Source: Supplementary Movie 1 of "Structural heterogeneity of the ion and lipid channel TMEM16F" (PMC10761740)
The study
The authors use atomic force microscopy, both single-molecule force spectroscopy and high-speed imaging (HS-AFM), together with patch-clamp recordings, to study the structure, mechanics and function of TMEM16F, a calcium-activated homodimer that works as an ion channel and a lipid scramblase.

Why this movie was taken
To watch a single TMEM16F molecule in a lipid bilayer in real time. Purified mouse TMEM16F, reconstituted in liposomes, was adsorbed on mica and imaged in tapping mode from its intracellular (cytoplasmic) face, in buffer with 2 mM CaCl2 at 24-26 °C. There is no fluorescence: colour is height (brighter is higher, full scale 6 nm). Left panel ("raw"): raw movie; right panel ("filt"): the same movie after Gaussian filtering. A title card comes first. 0.25 s per frame, 0.4 nm per pixel; scale bar 10 nm; clock printed in seconds, ending at 140.25 s; played at 30 frames/s.

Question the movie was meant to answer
How are the two subunits of a TMEM16F dimer arranged, and does that arrangement change over time?

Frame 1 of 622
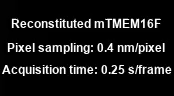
TMEM16F is a membrane protein built from two identical subunits, and this movie will look down on the cytoplasmic domains of one such dimer in a lipid bilayer. From cryo-EM and functional work, each subunit has ten transmembrane helices and its own groove facing the lipid, through which ions and phospholipid headgroups are thought to pass. Calcium binds within the membrane part of each subunit and shifts the helices lining that groove. In platelets this scrambling brings phosphatidylserine to the outer surface, where it supports clotting; its loss causes Scott syndrome.

The mouse protein here sits in 2 mM calcium, well above the micromolar levels that usually activate it, so its calcium sites are probably occupied, though occupancy does not prove that a groove is open. The AFM tip reads the height of the cytoplasmic surface, so it can report whether the two subunits separate, approach or rotate. It cannot see ions or lipids crossing, and at 0.25 s per frame it averages over faster motions.

The molecule's state is still unknown: this frame is only the title card, giving the protein and the sampling. The first images must show whether two subunits can be resolved, and how far apart they lie.

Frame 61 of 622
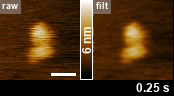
The two subunits of one TMEM16F dimer are resolved at the first time point: two cytoplasmic domains stand above the bilayer as separate peaks roughly 7-8 nm apart, joined by a lower saddle. The saddle fits subunits that are still associated, though the finite tip also fills in narrow gaps, so contact at the dimer interface is not proven.

The domains look unequal. One is taller and more compact, while its partner is lower and stretched obliquely, so the expected twofold symmetry is not evident. The subunits might be tilted or sitting differently on the support, or a flexible terminus or loop might be moving; the tip also crosses the two domains at different moments within the 0.25 s scan, so motion or tip shape could skew them. Such asymmetry says nothing yet about whether either groove is open. This is a starting arrangement only, and later frames must show whether the spacing and the inequality persist.

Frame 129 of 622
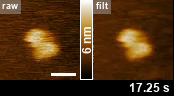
The TMEM16F dimer keeps roughly one orientation for about 16 s, then the axis joining its two cytoplasmic domains swings by roughly 40° within half a second, between 16.25 and 16.75 s. The domains stay joined: they draw in by about 1 nm in the seconds before the turn and lie about 6.5-7 nm apart after it, so no dissociation is shown.

The whole dimer may have rotated after a contact with the support or the tip gave way, and loose material does touch the upper domain at about 15 s. However, a rigid turn would carry both domains round, and the lower one keeps its oblique long direction to within about 10-15°. The subunits may therefore have slid or pivoted on each other, though stretching along the scan lines could help preserve that shape.

The height inequality is not a fixed difference between subunits: the upper domain is about 0.3 nm taller for 14 s, the two level out and briefly reverse at 15.25-16.25 s, and the upper one is taller again after the turn. A change of tilt or of flexible parts may precede the move. Calcium was present throughout and cannot alone explain the timing; whether a groove changed remains unknown.

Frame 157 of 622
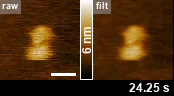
The two TMEM16F subunits now change their spacing as well as their direction. Their cytoplasmic domains move from about 6.5-7 nm apart to about 8 nm by 18.75-19.25 s, meet only at a narrow corner, and stay roughly 7.5-8.5 nm apart until 22.75 s. Within half a second they close to about 5.5-6 nm as their axis swings by some 30°; by 24.25 s it has turned roughly 15° further and the spacing is back near 7 nm. The axis is then close to the orientation it held before 16 s, so the swing is reversible.

A rigid dimer spinning in the membrane would keep its spacing, so the subunits probably also shift relative to each other, sliding or tilting about a loose interface. The cytoplasmic ends could splay while deeper contacts hold, which this view cannot test. The lasting wide state argues against flicker, and the close state persists for about half a second, but movement during a scan can shorten the spacing, and the lower domain's cut-off edge at 24.25 s suggests such movement.

Neither separation nor approach shows whether a groove opened.

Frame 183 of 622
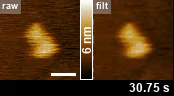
The TMEM16F dimer first holds one arrangement, then moves quickly. From 24.25 to 28.25 s its axis changes by less than 10° and its cytoplasmic peaks stay about 7 nm apart, so the turn seen earlier ended in a position that lasted about 4 s. By 29.75 s the domains have closed to about 6 nm and begun to slip sideways past each other; by 30.75 s the axis has tilted about 30° and the spacing is near 6.5-7 nm.

Pauses broken by quick moves suggest that the dimer rests in several similarly stable positions, probably set by weak contacts between subunits or with the mica. The sideways offset could be sliding at the interface, or whole-dimer rotation distorted by motion during the scan; the ragged edges at 30.75 s keep the latter possible.

The lower domain is now the taller by about 0.4 nm, although in nearly this orientation during the first 14 s it was the lower of the two. The heights nearly even out at 29.75 s before the axis moves on. This reversal fits variable tilt or flexible cytoplasmic parts better than a fixed difference or a lasting tip effect.

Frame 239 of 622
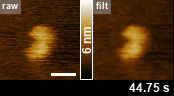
The TMEM16F dimer opens out again, then closes while turning, so its spacing changes reversibly. From about 31.5 s its axis lies close to the orientation held at 17-23 s, which suggests a recurrent position. The cytoplasmic peaks start about 7-7.5 nm apart and reach 8.5-9 nm at 35.75-36.75 s, with a distinct groove between them. They drop to about 7 nm within half a second at 37.25 s and widen again, to about 9 nm at 41.25 s. The axis then turns in three steps of some 15-20° each, and by 44.75 s it has turned about 45° and the peaks lie only about 6-6.5 nm apart, merged along one side with a notch on the other.

Return to the wide spacing suggests a recurrent arrangement rather than progressive dissociation. Closing with a turn also resembles the change at 22-23 s, which makes a real close state more plausible. Sliding or tilting about a loose interface probably contributes, but the one-sided notch could also come from whole-dimer tilt or motion during the scan. A loose particle or tip disturbance appears beside the dimer at 42.25 s, after the first closing step at 41.75 s, so it did not start the turn. Since calcium was constant, thermal motion may suffice; groove opening remains untested.

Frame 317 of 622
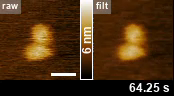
The TMEM16F dimer settles into a longer-lived arrangement after its close, notched state, which lasted only about a second. By 45.75 s the cytoplasmic peaks are about 7.5 nm apart across a waist, and the axis has reached the orientation it then keeps. Through 64.25 s the spacing is mostly 7-8 nm and the axis mostly within about 10°. There are two interruptions. The notched, close outline returns briefly at 49.25 s, near 6.3 nm. The domains then stay about 8 nm apart from 49.75 to 51.25 s, until the axis jumps back by some 20° within half a second and recovers over the next 1-1.5 s. The arrangement is therefore stable but left and regained.

The subunits are not related by an obvious twofold axis here: one domain runs roughly along the dimer axis, while the other spreads across it and is often slightly taller. Tip shape alone should broaden both alike, so tilt or rotation of one subunit relative to the other probably contributes. The spread domain also swings between oblique and more crosswise positions, suggesting local mobility within an associated dimer, although movement along the fast scan lines could exaggerate its width.

This pause supports several metastable arrangements, perhaps stabilised by contacts with the mica; groove state remains unknown.

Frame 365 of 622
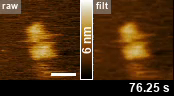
The TMEM16F dimer leaves its roughly 7.5 nm arrangement for a wider one, then begins to turn. The cytoplasmic peaks lie about 8.5-9 nm apart from 68.25 to 71.75 s across a lower saddle, and mostly about 8 nm apart to 75.25 s, while the axis stays within about 10°. Between 75.25 and 75.75 s the axis jumps by some 30° and the spacing falls to about 7 nm; by 76.25 s it has turned about 10° more and the domains are apart again, at 8-9 nm.

The wide state thus lasts several seconds without a turn, and the first turning step comes with a brief closing, as at 22-23 s and after 41 s. Here, though, the dimer reopens at once, so spacing and turning are probably only loosely coupled. The lower domain hardly changes its long direction as the axis swings, so sliding or pivoting of the subunits probably contributes alongside any whole-dimer rotation. Streaks along scan lines at the junction suggest mobile parts there, and motion during the scan makes both the dip and the contact at the interface hard to judge.

Loose material lies beside the lower domain at 70.25 s without a turn following, and again at 75.75-76.25 s as the swing begins, so its role remains uncertain.

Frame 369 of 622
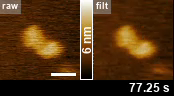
The TMEM16F dimer continues its turn, by about 35-40° in 1 s, and comes to rest near the orientation it held at 17-23 and 31-41 s. Its cytoplasmic domains end wide apart: the spacing is about 8-9 nm at 76.25 s and again at 77.25 s. The apparent dip halfway is unreliable, because the upper domain is sheared and cut off by motion during the scan.

The two peaks move in roughly opposite directions about a nearly fixed centre, as in whole-dimer rotation. However, the lower domain keeps almost the same long direction while the axis swings, which a rigid turn would not allow, so the subunits probably also pivot or slide on each other. The domains now point in different directions, making a bent, unequal dimer. Scan-line stretching could help preserve the lower outline, but it should act on both domains.

The streaked, notched junction is replaced by a continuous saddle, which suggests that the gap at 76.25 s was partly scan-time motion and weakens any reading of it as separation. Loose material moves away from the dimer during the turn. It may have nudged the dimer or released a contact, but coincidence is possible.

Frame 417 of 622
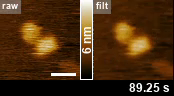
The TMEM16F dimer now holds its wide arrangement for the whole 12 s, its longest sampled stay there so far. The cytoplasmic peaks remain roughly 8-9 nm apart and their axis varies by only about 10°, ending close to where it began. Wide spacing is therefore probably a metastable arrangement comparable to the earlier 7 nm one, not just a stage in turning, though whether mica contacts help hold it is unknown.

The junction is less steady than the spacing. It narrows at 79.25 s, carries a raised shelf along one side at 85.25 s, and is a narrow waist again at 89.25 s. A mobile loop or terminus might bridge the domains intermittently, but scan-time motion could also draw such a shelf.

One domain is usually the taller, so the inequality can last many seconds, perhaps through a sustained tilt. Loose material often lies nearby without a turn, weakening the idea that its presence alone triggers rotation. Groove state remains untested.

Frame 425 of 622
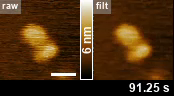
The TMEM16F dimer stays in its wide arrangement, but its subunits appear to be reoriented within it. The cytoplasmic peaks remain about 8-8.5 nm apart at both ends of these 2 s, with nearly the same axis. At 90.25 s they seem to reach 9.5-10 nm while the axis swings some 15-20°. However, one domain has an abruptly cut lower edge, so motion during the scan may exaggerate this brief excursion.

The lasting change is in the domains themselves. The previously compact upper one now stretches along the dimer axis and runs into a broad saddle, while its partner narrows and lies across that axis. This resembles the mismatched pair seen around 48-64 s, but at wider spacing, so subunit orientation and spacing can probably vary partly independently. Tilting or twisting of the subunits, or movement of a flexible cytoplasmic segment, could explain it. A sharp step at the junction suggests continued motion, and the fuller saddle does not prove tighter contact.

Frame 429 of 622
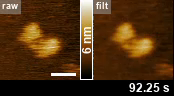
One subunit of the TMEM16F dimer reorients while the two stay in the wide arrangement. At 91.25 and 91.75 s the upper cytoplasmic domain stretches toward its partner and runs into it. By 92.25 s it is shorter and roughly triangular, while the peaks remain about 8-9 nm apart and the axis has turned back by some 10-15°. The partner keeps its oblique direction, and a narrow, deep cleft lies where the saddle had been.

Whole-dimer rotation would turn both domains together, so a twist or tilt of one subunit, or movement of a flexible cytoplasmic segment, is more likely. The stretched form of the upper domain therefore lasted only about a second here. The two domains still do not point the same way, so twofold symmetry is not restored. The new cleft shows that the fuller saddle was transient, but not that deeper contacts broke. A stepped shelf on the partner beside the cleft suggests scan-time motion, so the triangular outline is uncertain.

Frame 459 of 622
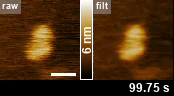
The TMEM16F dimer leaves its wide arrangement, first closing and then, 4 s later, turning. The cytoplasmic peaks stay about 8-8.5 nm apart until 94.75 s, drop to about 7 nm by 95.25 s with a fuller junction, and remain at 6.5-7 nm to 99.25 s while the axis barely changes. The axis then swings about 50-55° within half a second, by 99.75 s, with the spacing still about 6.5-7 nm. Closing and turning are therefore separate steps here, which supports loose coupling between spacing and orientation. The dimer ends near the orientation it held at 46-75 s.

The peaks move in opposite directions around a nearly fixed centre, as in whole-dimer rotation. Yet the lower domain keeps its oblique direction to within about 10-15°, so sliding or pivoting at the interface probably contributes, unless scan-time distortion preserves that shape.

The height inequality reverses as the dimer closes: the partner is taller up to 94.75 s, the upper domain mostly from 95.75 to 98.75 s, and they nearly match at the end. Closing may thus go with a change of tilt or of flexible cytoplasmic segments, which fits better than a fixed difference. None of this tells us whether a groove opened.

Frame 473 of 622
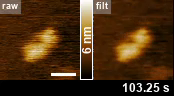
The TMEM16F dimer draws into a close arrangement, about 6-6.5 nm, until 101.25 s, then briefly opens, swings and draws together again. By 102.25 s the cytoplasmic peaks are about 8.5-9 nm apart, with a low junction between them, and the axis has moved back by some 20°. It then turns about 35° the other way within half a second, and by 103.25 s, after some 10° more, the spacing is near 7.5 nm. The subunits therefore probably separate only at their cytoplasmic ends while staying associated deeper down.

The upper domain is wedge-shaped and trails along the scan lines at 102.25 s, so motion exaggerates that gap, but the clear narrow waist at 102.75 s supports some real opening. The peaks move in opposite directions, as in whole-dimer rotation, yet the lower domain keeps its oblique direction. The final side-by-side offset thus probably includes sliding or twisting at the interface. A loose particle crosses beside the dimer at 101.25 s and could have nudged it, though coincidence is possible.

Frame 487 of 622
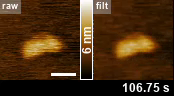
The TMEM16F dimer rests briefly in a close, offset arrangement, then turns while its cytoplasmic domains merge. The peaks lie about 6.6 nm apart from 103.75 to 104.75 s with the axis steady. The axis then swings roughly 30-35° within half a second, by 105.25 s, springs partly back at 105.75 s as two separate domains reappear, and turns again to end some 50° from the resting position by 106.75 s. Spacing stays near 6.5-7.5 nm throughout, so this turn needs neither the wide state nor a large separation. The partial return suggests a dimer trying a new position before settling into it, rather than one directed step.

The cleft becomes a continuous ridge and the domains almost match in height, suggesting that the taller lower subunit tilted or its flexible parts settled. The upper peak travels farther than the lower, so sliding or twisting probably adds to whole-dimer rotation. The final bend, with a faint fringe along its outer side, may partly reflect motion during the scan. Loose material stays several nanometres away during the first step, so a direct nudge is unlikely there. A fuller ridge does not prove tighter contact in the membrane.

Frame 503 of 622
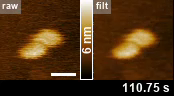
The TMEM16F dimer holds its new orientation for about 3.5 s, then reopens at its cytoplasmic side and turns back. From 106.75 to 109.75 s its axis stays within about 10° and the peaks lie roughly 7-7.5 nm apart, broadly merged, so this too is a resting position and not a passing stage of the turn. By 110.25 s the peaks are at least 8 nm apart across a narrow waist, with the axis hardly moved. The axis then turns some 20° by 110.75 s, with the spacing near 8 nm. Opening thus precedes this last turn, whereas closing came well before the swing at 99 s, so neither spacing change is specific to rotation.

The final domains are similarly elongated, nearly parallel and offset across a cleft, close to twofold symmetric. This supports a preferred arrangement of the dimer rather than progressive disruption. The bend at 106.75 s was short-lived.

Whole-dimer rotation plus sliding at the interface probably explains the change, though streaked edges at 110.25 s make the opening's exact size uncertain. Groove state remains untested.

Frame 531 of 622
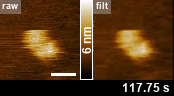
The TMEM16F dimer closes at its cytoplasmic side, stays merged for a few seconds, then makes its largest turn yet. By 111.75 s its axis has turned about 20-25° and the peaks have drawn in to about 6.5 nm; after a brief return to about 8 nm across a thin waist at 112.25 s they settle at about 6.5 nm, joined by a bent ridge. The axis then varies within about 15-20° to 117.25 s, and within the next half second it swings about 75°, back to the orientation held at 77-99 s. The domains had reopened to about 7.5 nm just before the swing, so the close state does not lead straight into it.

At 115.25 s the upper domain carries a lower side arm, gone half a second later. A flexible terminus, briefly attached loose material or scan-time motion could produce it.

The peaks move oppositely around a nearly fixed centre, as in whole-dimer rotation. Yet the lower domain's long direction changes by only about 10-20° while the axis turns 75°, so the swing probably includes one subunit moving round the other, unless scan-line stretching fixes that outline. The identical subunits carry no label, so a longer turn the other way is possible, and the upper domain's abruptly cut edge suggests that motion continues during this scan. Groove state remains untested.

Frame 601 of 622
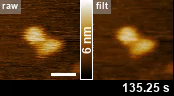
The TMEM16F dimer settles after its large turn and keeps nearly the same orientation for 17.5 s, so the turn ended in a metastable position, perhaps held by contacts with the mica. The axis stays within about 10° of its mean with no larger excursion. A low lobe stands beside the junction at 118.25 s and is gone half a second later; like the arm at 115.25 s it could be a flexible terminus, loose material or a domain traced twice, but no turn follows it.

The same orientation now hosts a close dimer: the cytoplasmic peaks are about 6-7 nm apart until about 131 s, whereas the dimer was 8-8.5 nm wide when it lay this way at 77-94 s. Orientation alone therefore does not set the spacing. Between 131 and 132 s the domains move slightly apart, to 7-7.5 nm, and remain so to 135.25 s while the axis turns by some 10°.

The junction also changes. A lower shelf beside the upper domain partly fills it at many moments up to 129.25 s, and by 132.25 s the domains meet only at a narrow waist. Mobile cytoplasmic segments clearing the junction, or a twist of the subunits, may explain both changes; scan-time motion may shape the shelf. The upper domain is usually the taller, again fitting changing tilt or flexible parts; groove state remains untested.

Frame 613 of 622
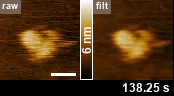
The TMEM16F dimer keeps its orientation for 3 s more, but its subunits look restless, with one domain changing shape and a new side arm appearing at the end. The cytoplasmic peaks stay about 6.5-7.5 nm apart and the axis varies by only 10-15°, so this resting position persists. The lower domain changes from flattened at 135.75 s to spread across the axis at 137.25 s and oblique again at 137.75 s, which suggests mobility within an associated dimer, although motion during the scan could shape single outlines.

At 138.25 s a lower arm rises from the junction side of that domain, leaving a notch beside the upper one, and a streak runs outward. A displaced terminus is possible, but briefly attached loose material, or the lower domain moving mid-scan and being traced twice, explains it equally well. A side arm at 115.25 s came 2 s before the large turn, but the lobe at 118.25 s led to none, so an arm does not predict a turn. A loose particle at 136.75 s prompts no turn. Groove state remains untested.

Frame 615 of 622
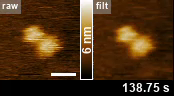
The TMEM16F dimer loses its side arm within half a second without turning, so the arm did not herald another large rotation as the one at 115.25 s might have suggested. The two cytoplasmic domains are again compact, nearly equal in height and offset across a narrow waist. Their peaks are still about 7.5-8 nm apart, and the axis has changed by less than 10°, so the resting arrangement survives.

Both peaks move about 2 nm in the same direction, as expected if the whole dimer shifts sideways in the bilayer rather than if its subunits rearrange, although stage drift could contribute. The lower domain ends closer to where the arm had been. This modestly favours a domain traced twice while moving, but a terminus folding back or loose material leaving remains possible.

Streaks on the lower domain's outer edge and at the junction suggest that parts are still moving. The near-equal heights again fit reversible tilt or flexible segments, and say nothing about the grooves.

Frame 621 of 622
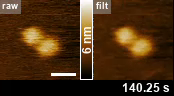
The TMEM16F dimer ends the movie still associated and in its resting orientation: its cytoplasmic peaks stay about 7.5 nm apart and the axis varies by only 5-10°. The junction remains mobile, because at 139.75 s a lower shoulder on the lower domain partly fills it, and by 140.25 s the narrow waist is back. A flexible terminus or loop moving in and out is a plausible cause, although motion during the scan could draw the same shoulder. The final domains are compact and similar in height, so the dimer again looks close to twofold symmetric.

Over the 140 s, the two subunits repeatedly moved between about 6 and 9 nm apart and returned, and their axis repeatedly revisited much the same two directions, some 45-65° apart. This suggests several metastable arrangements around a loose cytoplasmic interface, with mica contacts perhaps shaping the pauses. The lower domain kept nearly one long direction while the axis turned, so whole-dimer rotation cannot easily account for all of the turning, unless scanning stretched that domain. With calcium constant and no flux measured, the movie cannot link any arrangement to an open groove.

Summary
TMEM16F is a calcium-activated homodimer. From other work, each subunit has its own lipid-facing groove, thought to pass ions and phospholipid headgroups. This movie follows the cytoplasmic surface of one dimer for 140 s in constant calcium.

Two cytoplasmic domains stay paired throughout, but their peaks move between about 6 and 9 nm apart and return. The dimer spends seconds near 7.5 nm (46-67 s), in a wide state of 8 nm or more (68-72 and 77-94 s) or close, at 6-7 nm (95-101 and 118-131 s), with briefer close states, such as the notched one at 44.75 s. Its axis turns in quick steps, several of them 40-75° within half a second (16.5, 99.5 and 117.5 s). It mostly revisits two directions some 45-65° apart, with a 3.5 s stop in a third at 107-110 s, then rests in one from 118 s to the end.

Pauses broken by quick moves suggest several metastable arrangements around a loose interface. Whole-dimer rotation may explain part of the turning. However, the lower domain keeps nearly the same long direction while the axis swings, and spacing and domain shape change, so the subunits probably also tilt, slide or pivot. Thermal motion may drive this, and mica or tip contacts may shape it. Published cryo-EM dimers with and without calcium are nearly superimposable, with lipids near the dimer interface (PMC6414204), so shifts of 1-3 nm go well beyond them.

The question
The movie answers this partly. The subunits lie side by side as two raised domains, sometimes nearly parallel, offset and close to twofold symmetric (110.75 s), sometimes clearly mismatched (91.25 s). The arrangement changes: the peaks are about 6-6.5 nm apart and merged at 44.75 s, about 8 nm across a cleft at 110.75 s, and about 7.5 nm across a narrow waist at 140.25 s. Rigid rotation within the membrane would change neither the spacing nor the angle between a domain and the axis, so some relative movement is likely.

The movie does not establish whether the subunits slide, tilt or twist, whether deeper contacts break, or whether any arrangement has an open groove. Scan-time motion makes the briefest states uncertain.

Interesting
1. Spacing and turning seem loosely coupled. Closing came 4 s before the swing at 99 s, with it at 23 and 75.5 s, while opening came before the turn at 110.5 s; and one orientation hosted both wide (77-94 s) and close (118-131 s) dimers. A dimer in the study's other movie, in soybean lipids, stayed about 10-13 nm wide and made no comparable large turns for minutes, before and after calcium, so such hopping is not an inevitable result of scanning. Confidence is low, with few events; automated tracking of many dimers, on mica and on softer or cushioned supports, would test it.

2. Height and shape inequality moves between the subunits: the upper domain is taller at 0-14 s, the lower at 24-28 and 77-94 s, and the order flips as the dimer closes at 95 s. In other work an asymmetric TMEM16F dimer has one kinked helix 6, and kinking goes with an outward shift of the intracellular domain toward the membrane (PMC10423226), which might contribute. Confidence is moderate that the inequality is not fixed, low on its cause. Labelling one subunit, truncating termini and rotating the scan direction would help; rotation would also show whether the lower domain's fixed direction is real.

3. Side arms, lobes and shelves appear near the junction (115.25, 118.25, 138.25 and 139.75 s) and vanish. They could be a flexible terminus, loose material or a domain traced twice. Confidence is low; faster line scans and terminus-deleted protein could separate these.

4. Interface motion might matter for activity. In simulations, loss of a calcium ion bound at the dimer interface precedes groove opening (PMC9484709). Whether the movements here disturb that site is a guess; comparing dimers with and without calcium, or with that site mutated, alongside a scrambling assay, would test it.

